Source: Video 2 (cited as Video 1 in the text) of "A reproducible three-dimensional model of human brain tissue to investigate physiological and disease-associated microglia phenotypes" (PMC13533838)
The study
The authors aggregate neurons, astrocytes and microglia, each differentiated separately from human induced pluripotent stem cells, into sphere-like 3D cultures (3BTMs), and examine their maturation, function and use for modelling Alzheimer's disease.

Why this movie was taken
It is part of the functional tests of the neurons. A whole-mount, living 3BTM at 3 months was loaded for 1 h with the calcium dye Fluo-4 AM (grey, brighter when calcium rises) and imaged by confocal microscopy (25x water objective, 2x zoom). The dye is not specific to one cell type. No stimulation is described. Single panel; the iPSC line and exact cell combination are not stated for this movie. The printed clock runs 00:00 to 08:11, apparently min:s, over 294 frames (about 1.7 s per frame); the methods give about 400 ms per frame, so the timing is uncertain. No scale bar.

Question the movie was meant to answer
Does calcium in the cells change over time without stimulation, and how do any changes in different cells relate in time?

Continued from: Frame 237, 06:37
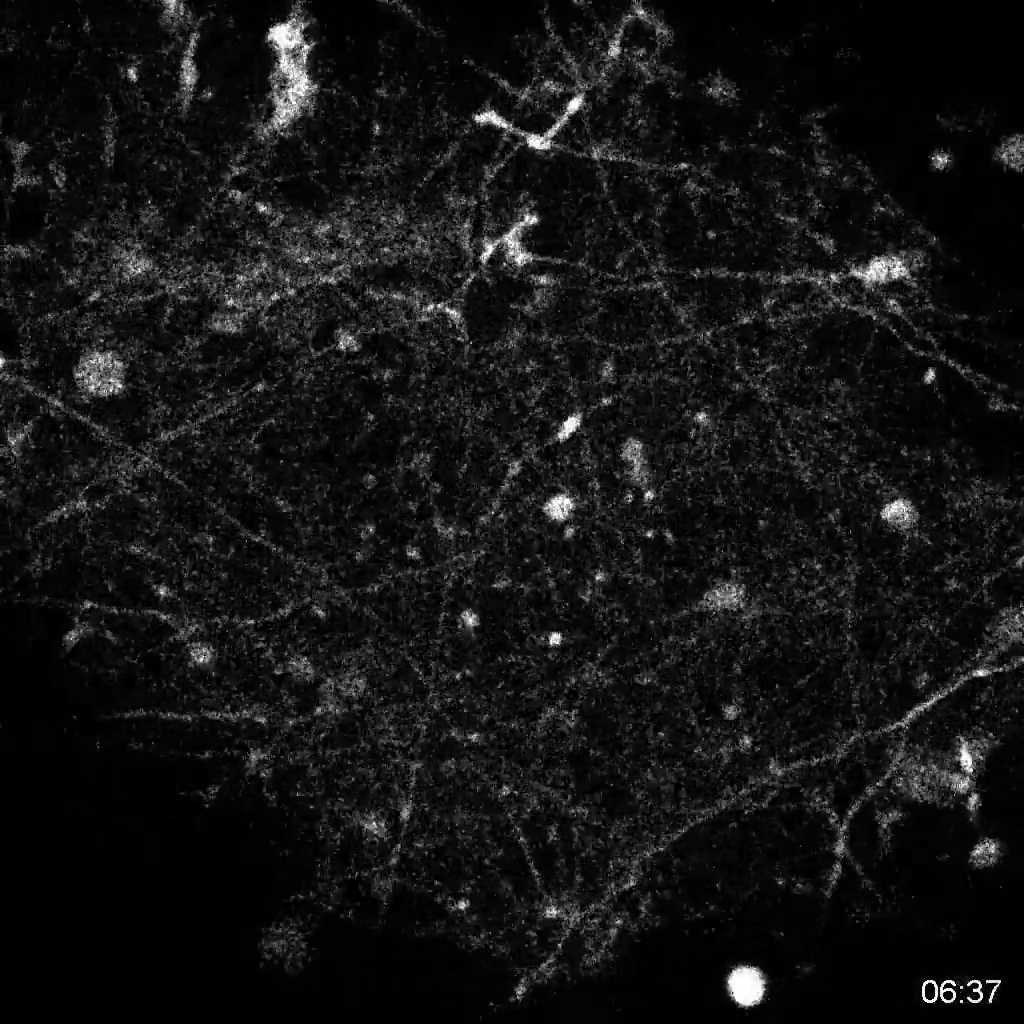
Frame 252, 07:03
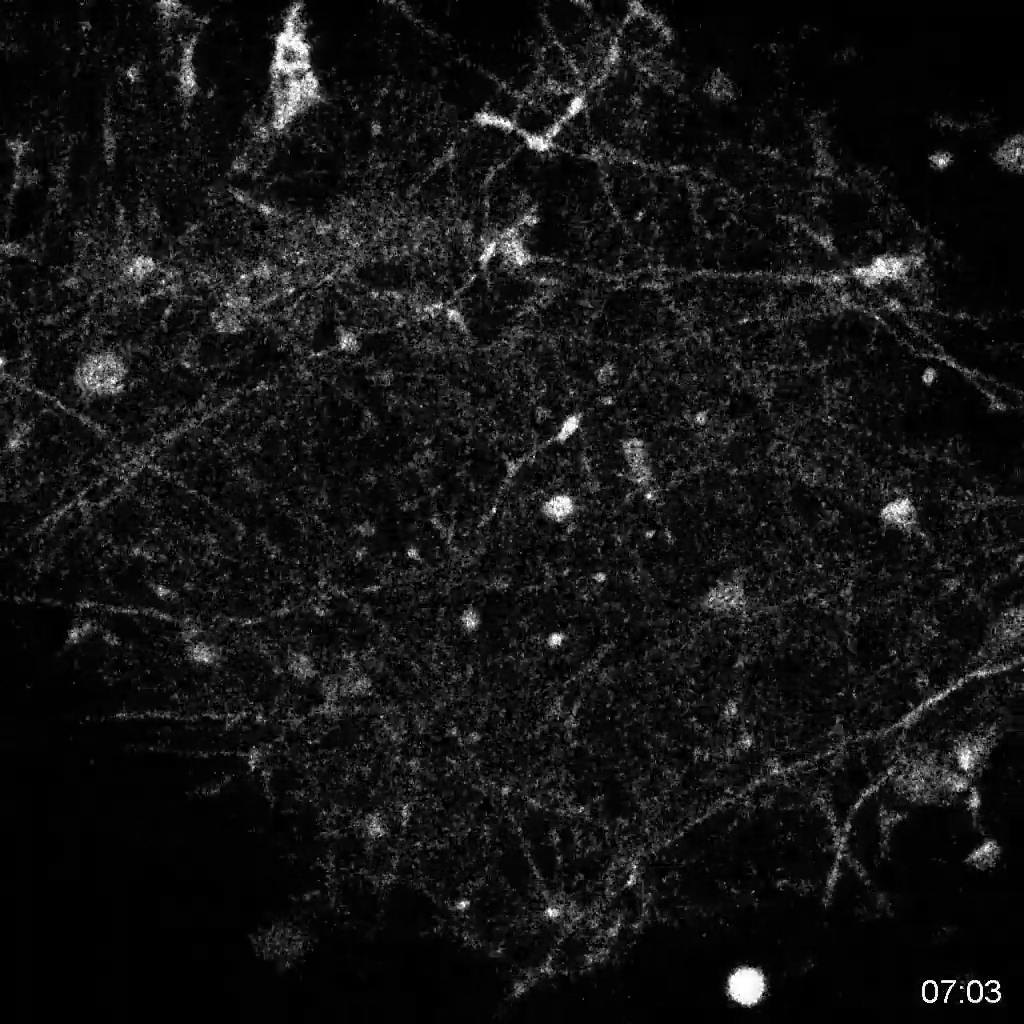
The network recruits itself only weakly after the burst at 06:17. Calcium in the mesh is low from 06:37 to 06:41, lifts very slightly across the tissue between 06:43 and 06:52, is back at rest by 06:53, then rises by about a quarter to a third within 2 to 5 s, peaking at 06:58, and is cleared by 07:03. The peak is therefore a separate weak burst and not the end of a gradual ramp. Reserves only partly restored after the paired bursts could let excitation spread without igniting fully; the faint lift before it may be sparse, asynchronous firing or slow astrocyte release. It comes about 40 s after the last strong burst, so a short burst may need less recovery than the prolonged ones, though strength and spacing vary widely.

At 07:03 the descending neurite at left fades with the mesh and the rising one beside it stands out, as expected when activity stops. The large bright body at upper left shows dark, rounded hollows, perhaps vacuoles or dye-poor nuclei. The central round body stays nearly steady.

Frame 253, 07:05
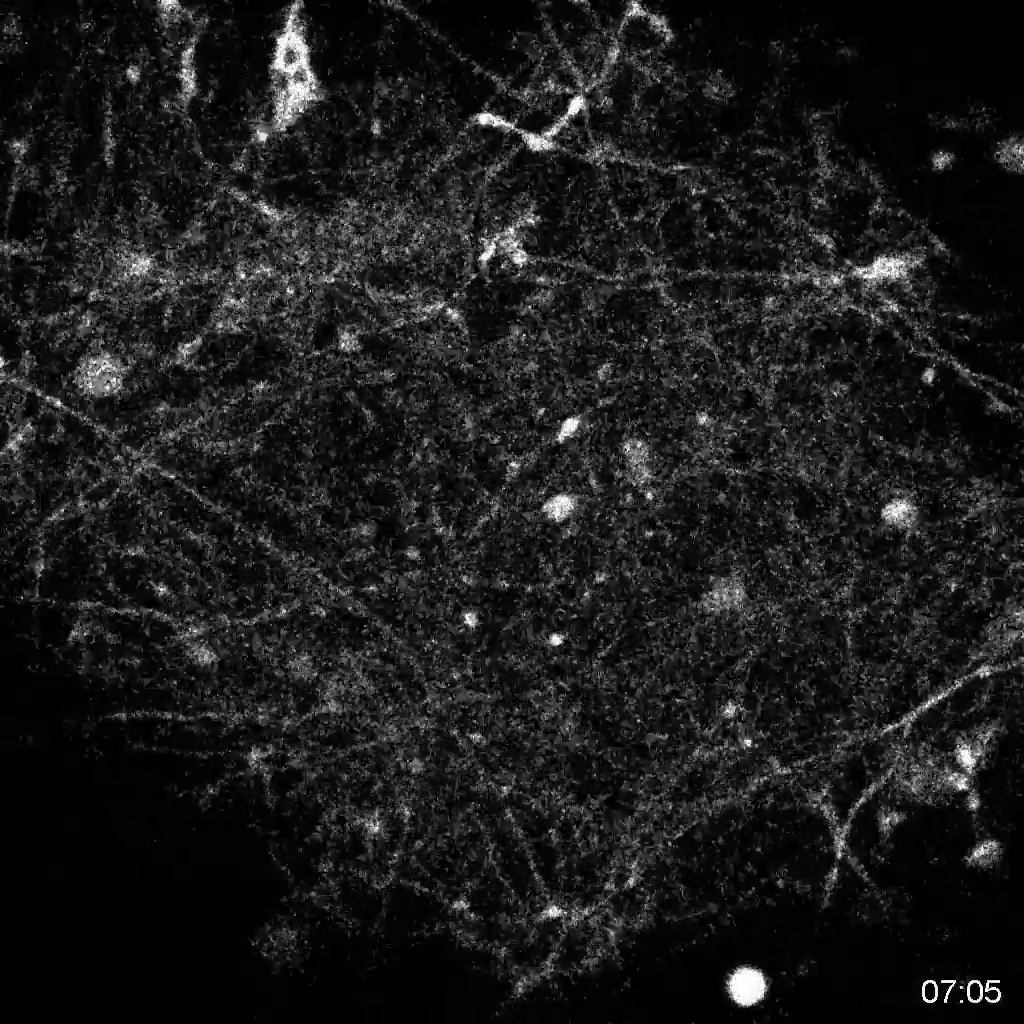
The network fires again, with calcium rising by nearly half across the whole mesh within about 2 s, in the central and lower tissue as well as the left felt. No front is seen, though one frame step could hide one. This rise comes only about 7 s after the modest peak at 06:58, closer than the earlier pairs. A weak event probably spends little transmitter, and residual presynaptic calcium may help excitation reignite, but that is a guess.

The descending neurite at left brightens by about half in the same step and reappears as a long line, as it has in each burst, so it is probably recruited with the mesh. The neurite crossing it and the beaded neurite near the centre also gain some signal and neither is lost, which argues against a change of focus as the source of this rise. The multipolar soma and the central round body show no matching jump, again placing the response mainly in fine processes.

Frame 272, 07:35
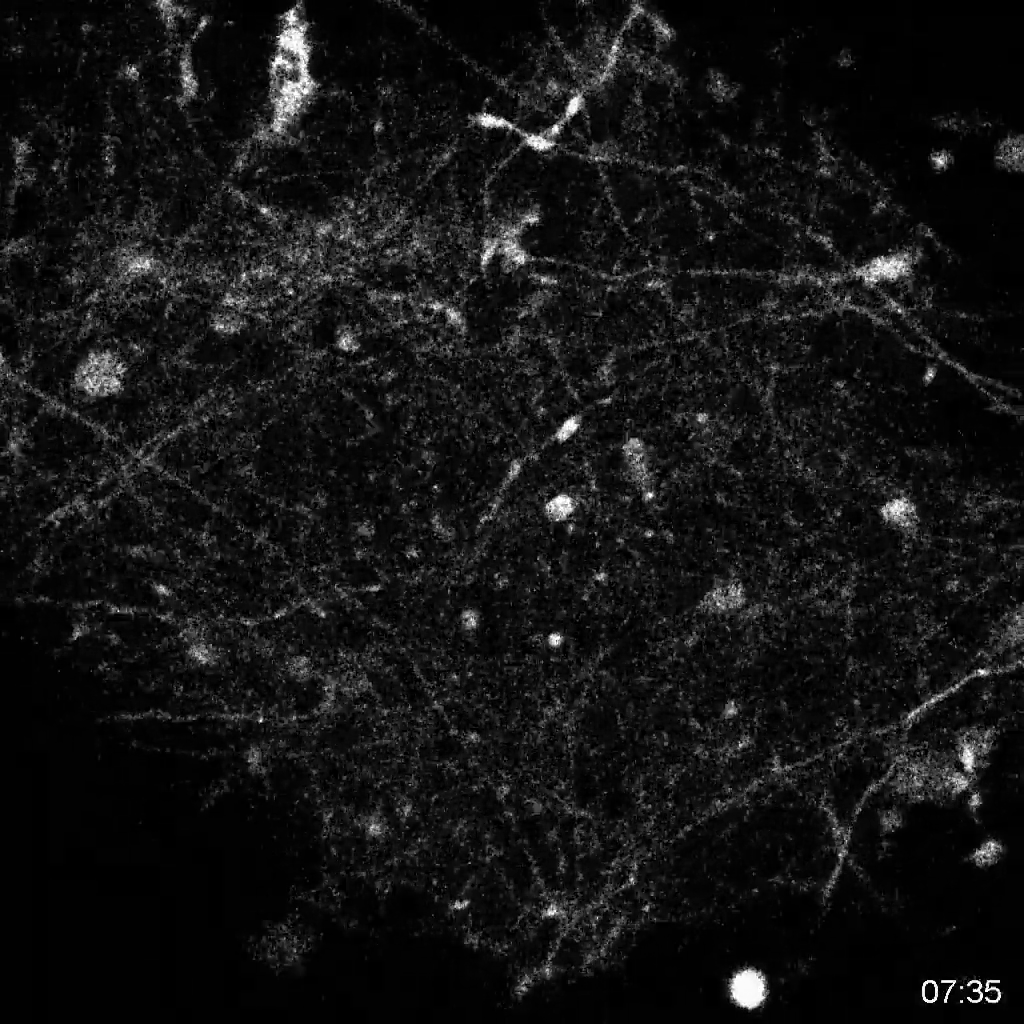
The network discharges and resets in small steps. Calcium in the mesh drains by 07:14 with a brief rebound at 07:09, jumps across the whole field at 07:20, including the central and lower tissue, and has mostly fallen by 07:22 to 07:25. A weaker rise, about a quarter and again shared by the whole field, comes at 07:29, and the mesh is low at 07:35. Rises 9 to 15 s apart suggest that each leaves enough transmitter and excitability for recurrent synapses to reignite soon, unlike the minute or more without a strong burst after the two prolonged ones.

The descending neurite at left remains visible at 07:25 while the surrounding felt dims. It does so after most bursts, so it is better read as a thicker process that clears calcium late than as a test of focus. By 07:35 it and its crossing partner are both faintly visible and the central beaded neurite is clear, as expected when the mesh is quiet. The multipolar soma and the central round body show no clear matching cycle.

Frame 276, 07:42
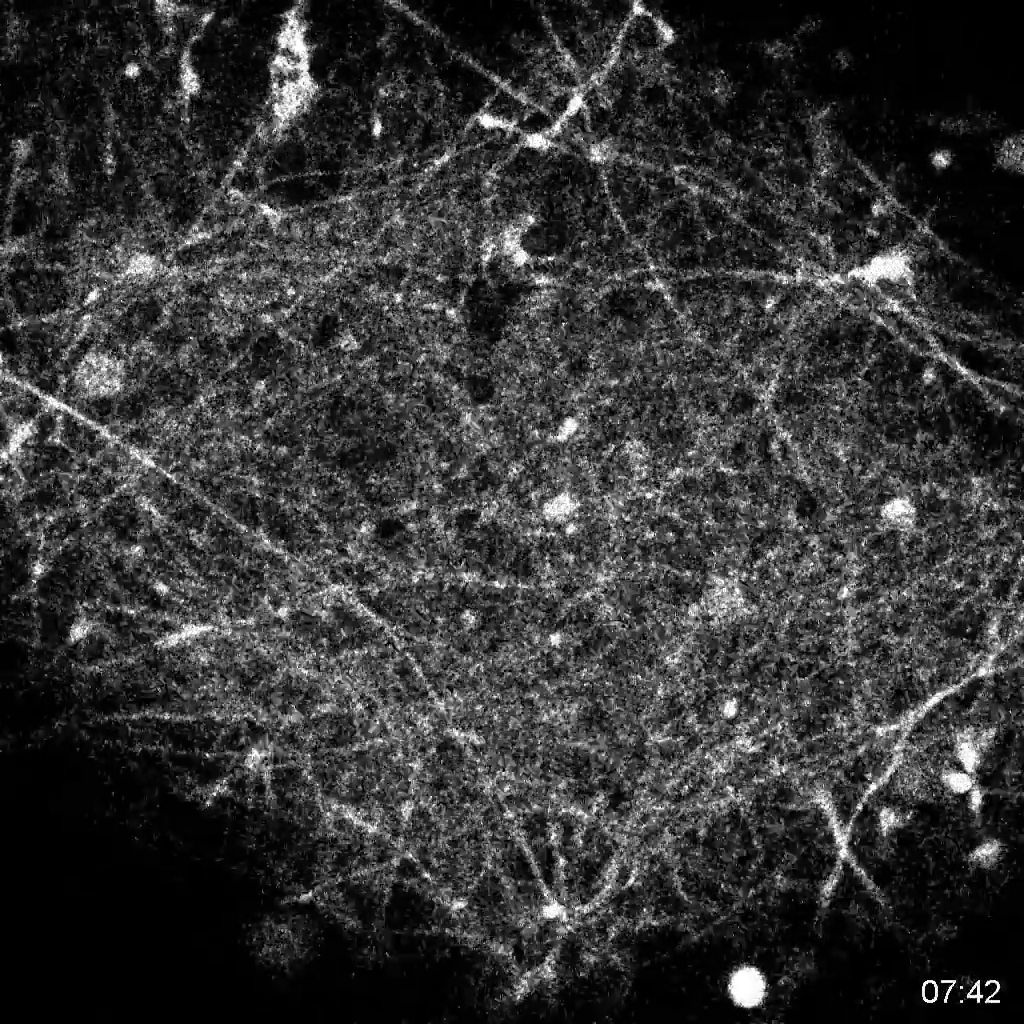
The network ignites again, abruptly, and this time holds its activity. Calcium more than doubles across the whole mesh between 07:35 and 07:37 with no visible front, then keeps climbing for about 5 s to reach roughly three times its resting level at 07:42, when short bursts were usually already draining. About half of the rise comes after the first step. Sustained entry, probably from reverberating synaptic excitation or unresolved repeated bursts, must be outrunning clearance. This comes only about 17 s after the 07:20 event and 8 s after a weaker one, so a minute's rest is not required before prolonged firing, as I suggested at 04:47.

The descending neurite at left nearly doubles in the first step and keeps brightening, while the central beaded neurite holds its contrast throughout. With no exchange between them, refocusing is unlikely to make this rise. The multipolar soma brightens more slowly, as at 04:28, consistent with gradual loading of a large cell body, and other large cell bodies follow the same course. Dark, rounded gaps stay unfilled, so not every structure responds.

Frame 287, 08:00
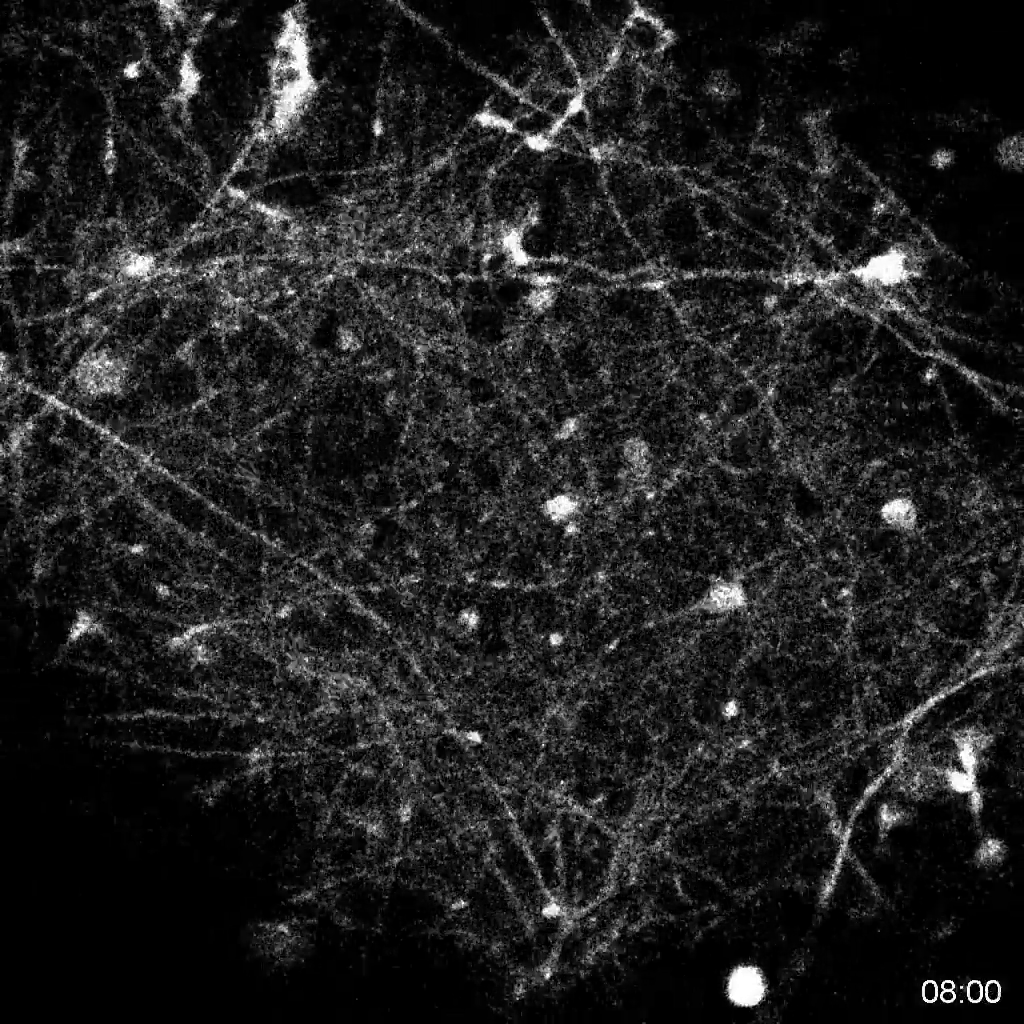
The network keeps reverberating instead of resetting, then lets go. Calcium in the mesh eases from 07:42 to 07:45 but stays far above rest, at about three quarters of its rise or more, wavering through 07:54, rebounds slightly at 07:58 and falls steeply by 08:00. Raised for about 23 s since 07:37, this is the longest active spell so far, though only a few seconds longer than the two earlier plateaus. The repeated small dips and rebounds favour reignition before clearance finishes, probably by recurrent excitation, over one steady influx.

The multipolar soma right of centre climbs while the mesh wavers, more than doubles by 07:58 and stays bright at 08:00. The cell bodies beside the felt and at the end of the horizontal neurite also stay high. This is a clear sign that large cell bodies sum calcium over successive bursts and clear it more slowly than fine processes.

The spindle-shaped body and its beaded neurite dim during this spell although the mesh is active. The same happened late in both earlier long bursts, so prolonged firing may shift the tissue slightly; swelling of active cells is one possible cause.

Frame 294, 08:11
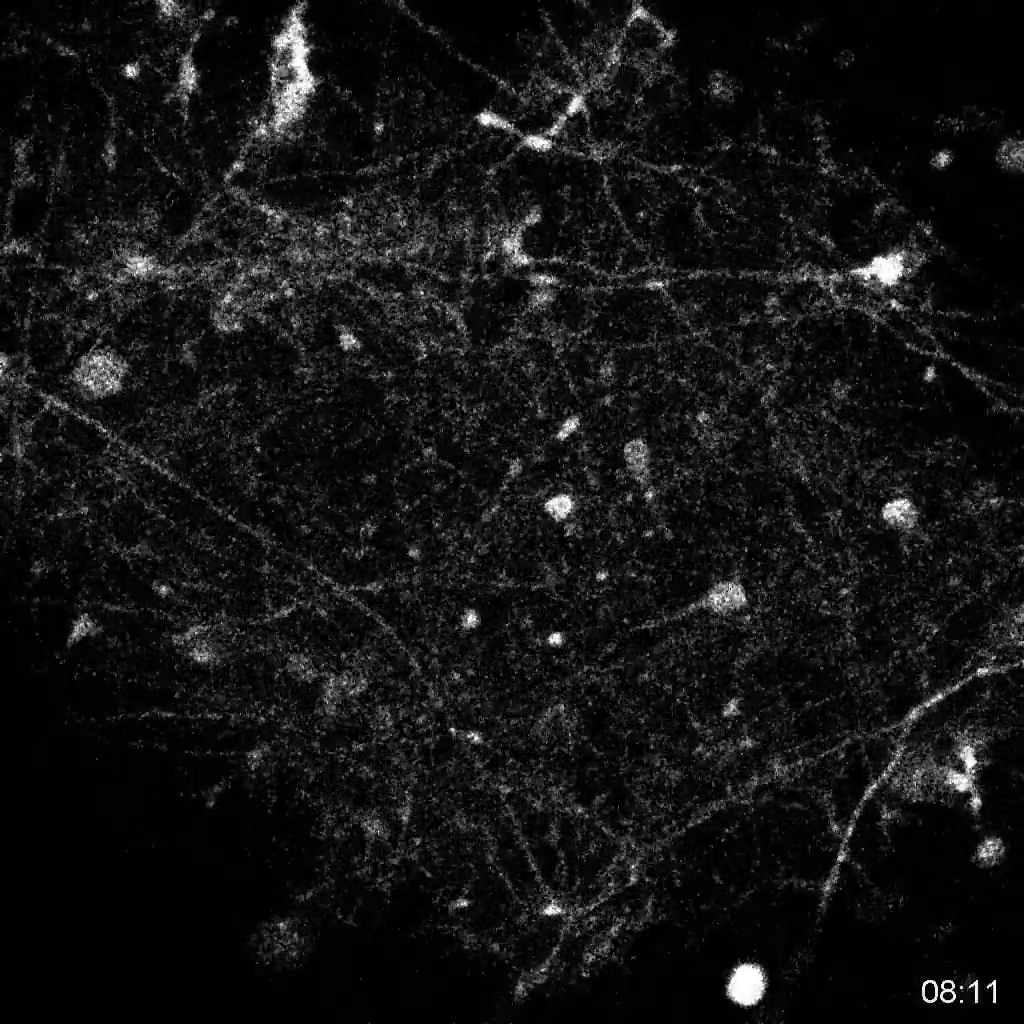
The network is resetting after its longest active spell. Fine processes across the field clear calcium from 08:00 to about 08:08, fastest in the first few seconds, then stay low to 08:11 without a new burst. The steep fall at 08:00 is thus followed by a slower tail, as expected if pumps, Na⁺/Ca²⁺ exchange and ER uptake work against residual firing or mitochondrial release. The dense upper-left felt again keeps the most signal.

The multipolar soma stays about half again brighter than before the burst long after the mesh dims, and the cell body at the end of the horizontal neurite also stays bright, supporting slow clearance from large cell bodies. The spindle-shaped body and beaded neurite remain dim, so the tissue has probably not yet settled back.

Across the movie, calcium rises without described stimulation, irregularly and nearly synchronously throughout the mesh, with larger cell bodies following slowly. This fits a synaptically coupled neuronal network. The wave confined to the felt at 05:04 shows that slower, local, perhaps astrocytic signals occur beside it; without blockers or cell-specific markers neither origin is proven.

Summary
Cells in this three-month culture behave as a coupled network that repeatedly discharges and resets without any described stimulation. Calcium rises abruptly across the mesh of fine processes, with no visible front, then clears over seconds. Recurrent synaptic excitation probably recruits the neurons; pumps, exchangers and the ER would then restore resting calcium. After a weak rise at 00:02, the mesh fires near 00:32, 00:44, 01:21, 01:48, 02:03, 02:23 and 02:49. Three prolonged bursts of similar height follow, each raised for about 19 to 23 s, beginning at 02:59, 04:28 and 07:37. The first two are each followed by more than a minute with only weak shared rises (such as 03:42, 05:25 and 05:54); bursts at 06:06, 06:17, 07:05 and 07:20 and a weak one at 06:58 precede the third. At 05:04 the dense upper-left felt alone produces a wave that crosses it in about 3 s. At least five larger cell bodies load during the prolonged bursts and mostly clear more slowly than the mesh. The printed clock advances unevenly, so short intervals are approximate.

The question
Largely answered for the mesh. Calcium changes without described stimulation, and every field-wide rise appears in nearly all parts of the tissue in the same frame; at 05:04 the activity is local instead. Areas far apart share almost the same time course (median correlation 0.97), whereas single cells in the companion 2D culture movie are almost uncorrelated (median 0.01), although that compares mesh areas with cell bodies. Larger cell bodies follow the network with slower rise and recovery, but spike timing between individual cells is not resolved. The brightest round body is saturated on the display, so its steadiness is uninformative. The long descending neurite at left brightens with each clear burst and fades late; its changing clarity is mainly calcium and not focus. In similar 3D human neuron–astrocyte cultures, tetrodotoxin abolished such rises and AMPA- or NMDA-receptor block reduced them (PMC7581002). Here neuronal origin and synaptic coupling remain inferences.

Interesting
The wave in the felt starts at the end beside a bright soma and spreads to the other end between 05:04 and 05:07, with a sharp outline and a peak above that patch's level in the long bursts. The same felt also over-responds at 00:44. This may be one astrocyte's calcium wave, possibly able to act together with a burst; confidence is moderate for the wave and low for the cell type. An astrocyte-targeted indicator with a neuronal one in a second colour would test it.

Burst length and rest vary. More than a minute without a strong burst follows the first two prolonged ones, yet the third begins only 17 s after a short burst. Weak but tissue-wide rises during the rests suggest that recruitment persists while amplification fails, perhaps through transmitter depletion or afterhyperpolarisation; confidence is low with so few events. Long recordings, electrode arrays and receptor or sodium-channel block would test it.

The spindle-shaped body and its beaded neurite dim late in each of the three prolonged bursts, and after the first two recover over roughly 30 to 60 s. Because the calcium rise comes first, the movement cannot easily create the burst; activity-linked swelling could instead shift the tissue. Confidence is low to moderate. A calcium-insensitive structural dye, imaged in volumes with and without tetrodotoxin, would test this.

